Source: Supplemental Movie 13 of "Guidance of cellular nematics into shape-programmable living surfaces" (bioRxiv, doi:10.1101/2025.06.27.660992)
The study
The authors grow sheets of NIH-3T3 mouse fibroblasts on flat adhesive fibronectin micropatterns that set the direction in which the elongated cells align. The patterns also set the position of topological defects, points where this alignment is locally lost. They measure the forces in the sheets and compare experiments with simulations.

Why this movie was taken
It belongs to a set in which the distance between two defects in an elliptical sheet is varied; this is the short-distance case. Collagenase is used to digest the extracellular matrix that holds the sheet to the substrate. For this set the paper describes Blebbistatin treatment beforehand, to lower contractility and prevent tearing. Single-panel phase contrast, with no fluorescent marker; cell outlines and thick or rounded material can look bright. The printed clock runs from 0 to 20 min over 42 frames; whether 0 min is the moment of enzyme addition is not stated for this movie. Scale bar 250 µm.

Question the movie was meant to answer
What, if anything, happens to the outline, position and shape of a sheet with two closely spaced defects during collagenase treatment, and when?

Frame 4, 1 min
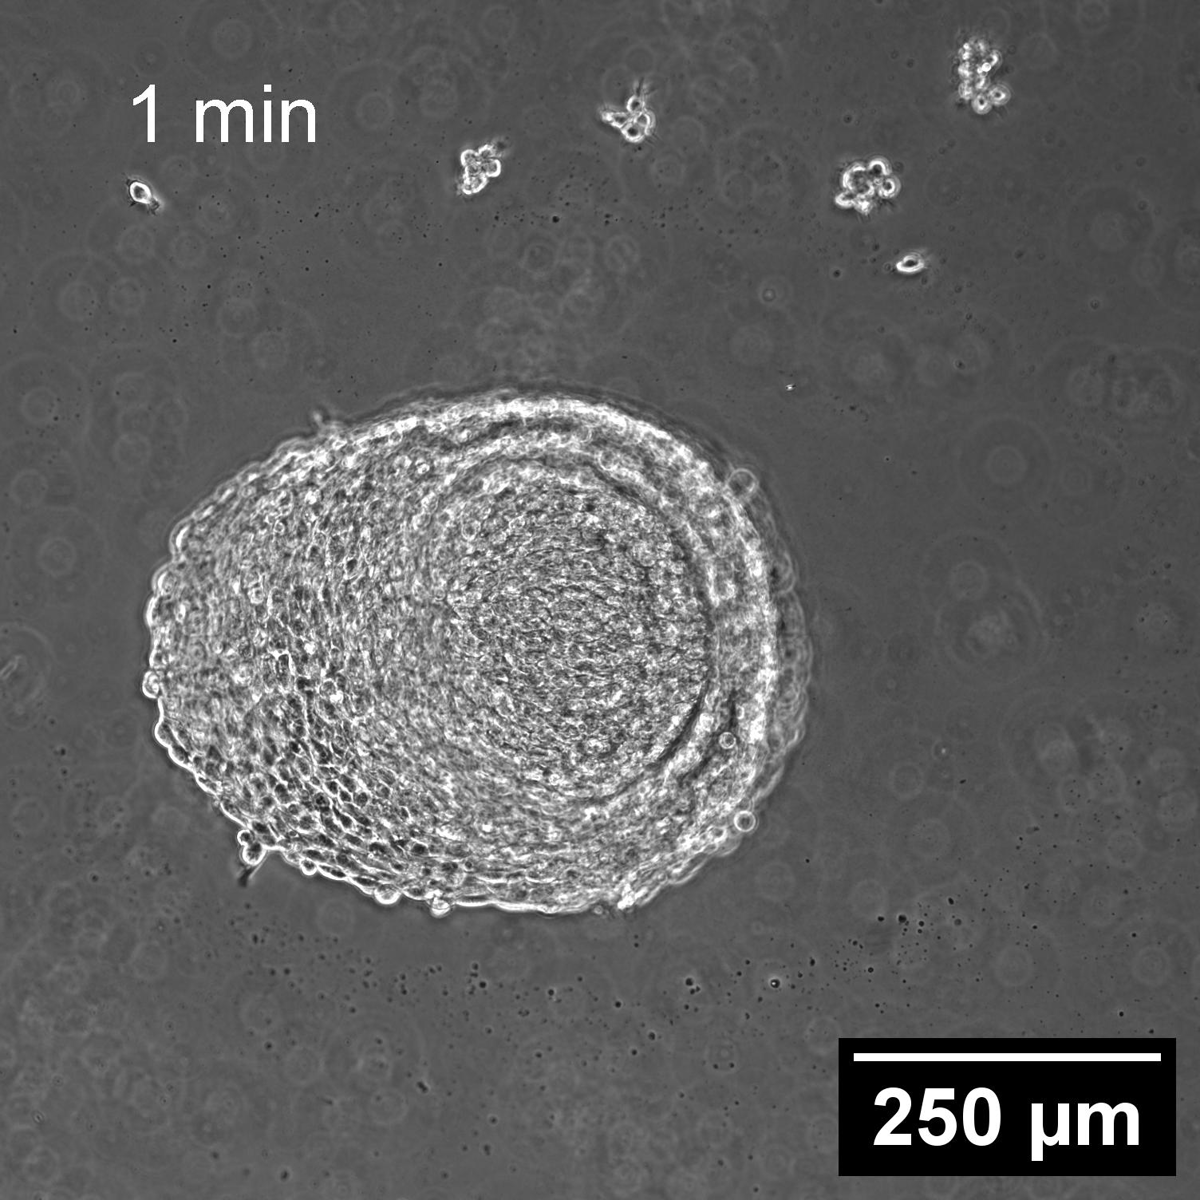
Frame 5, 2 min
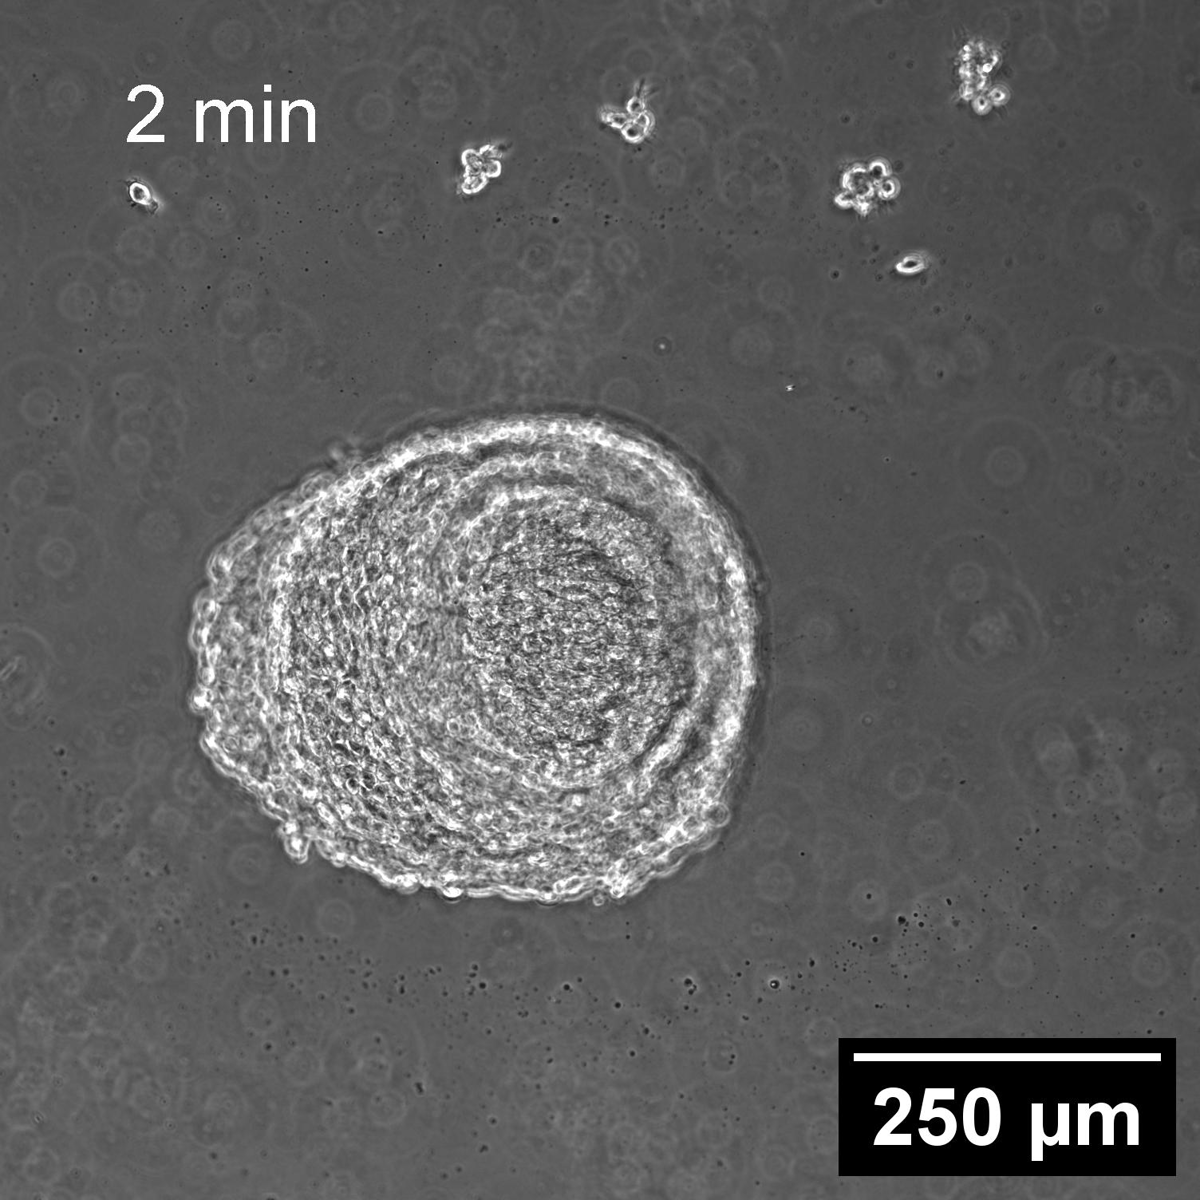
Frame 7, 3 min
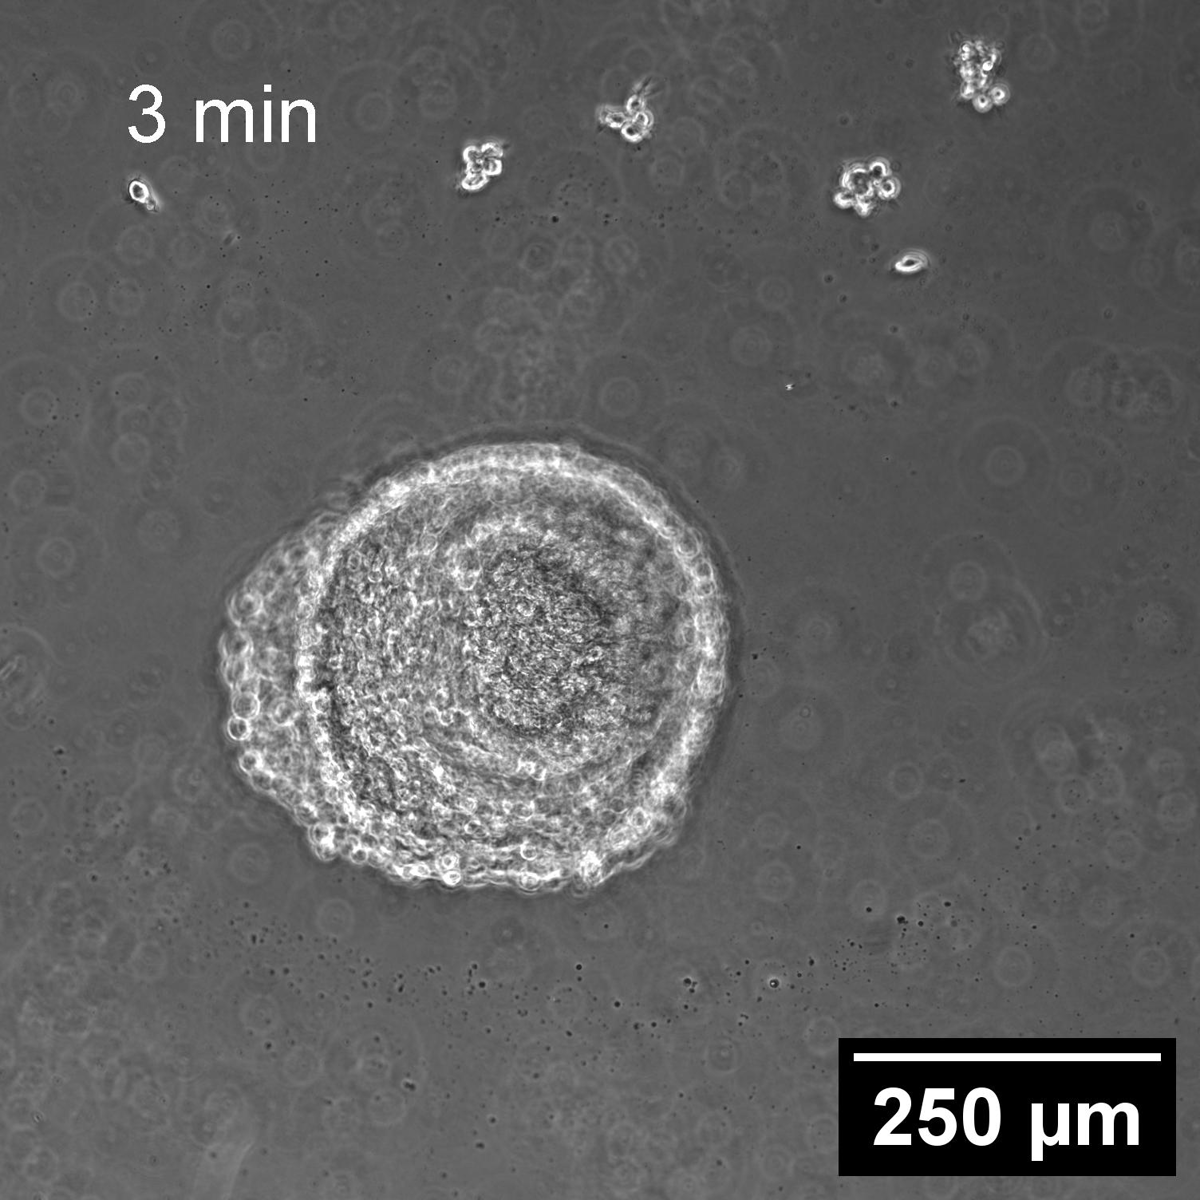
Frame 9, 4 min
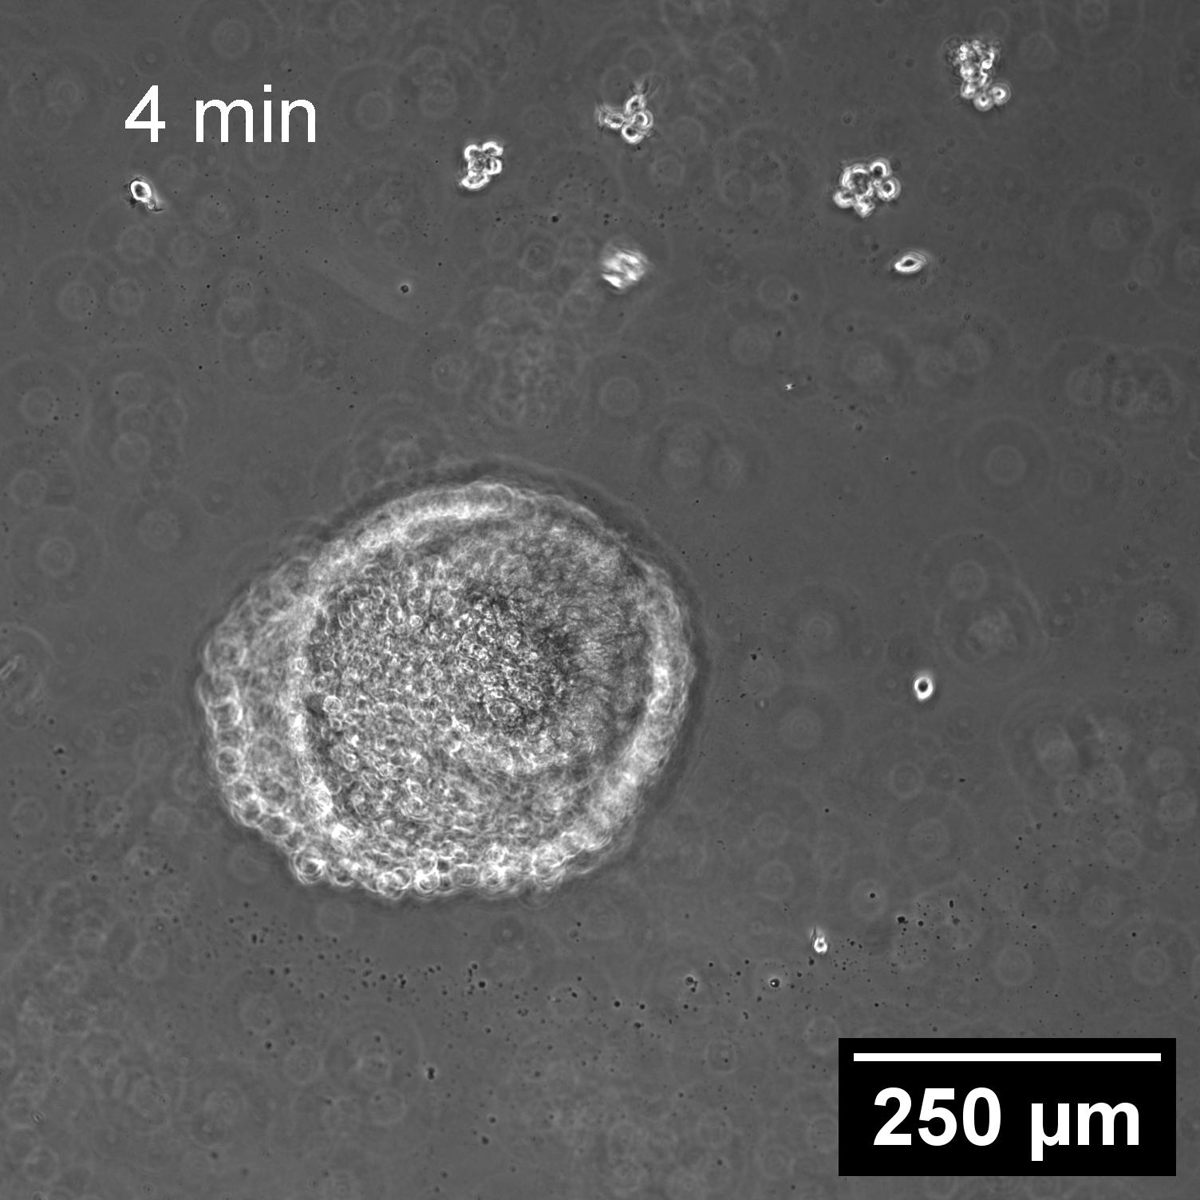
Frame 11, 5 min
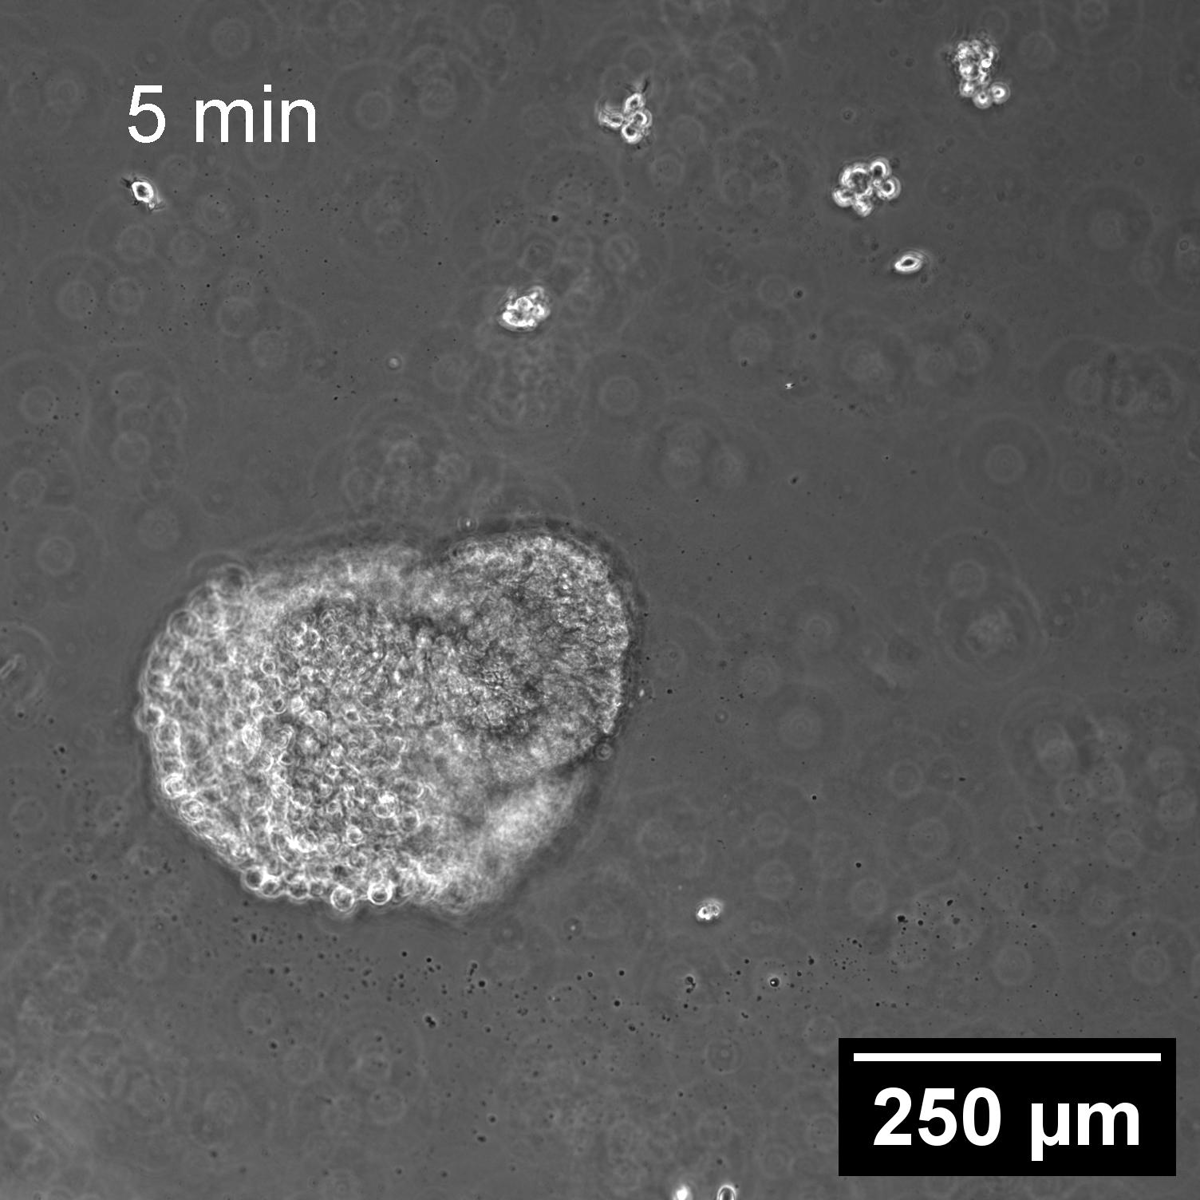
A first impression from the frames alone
Coupled flip: the closed rim opens within about 30 s at the early end while the retracted late-end margin moves back outward. At 3-4 min a nearly closed bright rim surrounds the sheet. Between frames 9 and 10 its early-end upper part vanishes and finely textured interior tissue forms the edge. Over the same period the late-end margin, which had been retracting, goes back out by roughly 80-90 µm and its beaded cells come into focus. Cells in the middle move far less. Simple contraction after loss of anchorage would not reverse the movement of a free margin. The speed and coupling suggest a shell-like instability: a curled or cup-shaped sheet snapping, tipping or partly everting. The background does not mention an intermediate closed state or a reversal. Both are visible in the frames, but the three-dimensional mechanism is inferred.

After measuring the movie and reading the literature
Detached tissue cup appears to tip over
In one movie, a cell sheet that had folded into a deep cup most likely leaned over and settled on its side while still shrinking, so that its rim seemed to open on one side and its other edge seemed to move back out.

No depth data exist for this movie, so its main explanation, tipping, is inferred, and it rests on one sheet. A test for a purely rigid tilt failed: the two rims do not move equally.

The observation itself is real. The sheet folds into a deep cup seen along its axis, with a nearly closed bright rim at frames 7-8. The late-end margin then stops retracting and goes back out by about 100 um, 92 um of it by frame 13. The early-end upper rim vanishes between frames 9 and 10 and fine-textured tissue becomes the edge. Substrate marks do not shift sideways, and they show no focus jump.

What is seen favours leaning. Between frames 7 and 10 the near rim moves left by 81-89 px (3 of 4 patches), the far margin by 35-49 px (3 of 3), and the core by 11-22 px (4 of 4, weakly matched). Rims moving the same way over a slower base is what a leaning cup gives in projection: the near rim passes inside the base outline while the far rim goes out. That the near rim moves twice as far means narrowing, or local rim motion, is added. The end state is a body about 438 um long, smooth and narrow at one end, beaded and wide at the other, aspect ratio 1.67, like the paper's side view of short-distance cups.

A snap as main cause is less likely. The near rim had been sliding in since frame 4 and only doubles its speed at frame 9-10; even then its step of about 37 um is well below the first retraction of about 107 um per frame. The far margin rises and settles over minutes. A brief local snap between frames stays possible. So does unrolling of the late flap, though area falls and the whole outline moves left. Margin sharpness rises from frame 8 to 17 but slips back after, so it is weak support.

The full event appears in 0 of 4 other experimental movies. S9 shows a protruding in-focus base without a reversal; S15 stays axis-up; S11 turns out of view; S17 is too short. Simulation S14 is monotonic. Loose debris drifts in the direction of the lean, so flow may have helped; the cause is untested.

The paper's text, Fig. 5, S8 and S9 report the bowl and its shape, not the lean. What is left is a caution: after about 3 min, this movie's outline probably mixes viewing angle with shape.

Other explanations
1) Snap or partial eversion of the shell, alone or as the main cause: about 0.10. For: the near rim doubles its speed and disappears in one interval, and moves more than the far rim. Against: peak rim step about 45 px (37 um) per frame, below the first retraction of about 131 px (107 um, right edge, frames 2-3); far margin rises and decays over minutes; S14 is monotonic. At 30 s per frame a brief local snap is untested.
2) Late flap unrolling with no tilt: about 0.10. For: the flap lay outside the bright band. Against: near rim and centroid move left too; area falls.
3) Rigid translation by flow: about 0.04. Against: core lags, outline aspect ratio goes from 1.13 to 1.67.
4) Focus drift, stage drift, splice: <0.01.
TRIGGER, untested: loose debris drifts left and down-left at frames 8-14, the direction of tipping. Flow, the last attachment letting go, and top-heaviness cannot be told apart; flow contributing about 0.5.

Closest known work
Nearest: the source preprint 10.1101/2025.06.27.660992 (opened): same movie, same cup shape and side view; not described there: the leaning or margin reversal. Next: PMC13274700 (opened, keyword passages): detached fibroblast sheets contract anisotropically, +1 defects give mounds, a corner folded or torn by liquid movement is noted; no cup tipping or margin reversal in the passages read. Abstracts only, not opened: PMC9844985, PMC5062935 and PMC6018151. Left as new: only a note that this one cup probably falls over during the recording.

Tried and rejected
Stage and focus drift. A check discarded: its drift patch overlapped the scale-bar overlay. Purely rigid tilt (rejected: unequal rims). Sheet re-expansion (area falls). Full repeat elsewhere (none). Small core patches in a check often failed (NCC <0.3) and were replaced by larger ones in a check. Masks after frame 14 can include debris; frame 22 used for end shape. All five other-movie openings were used.

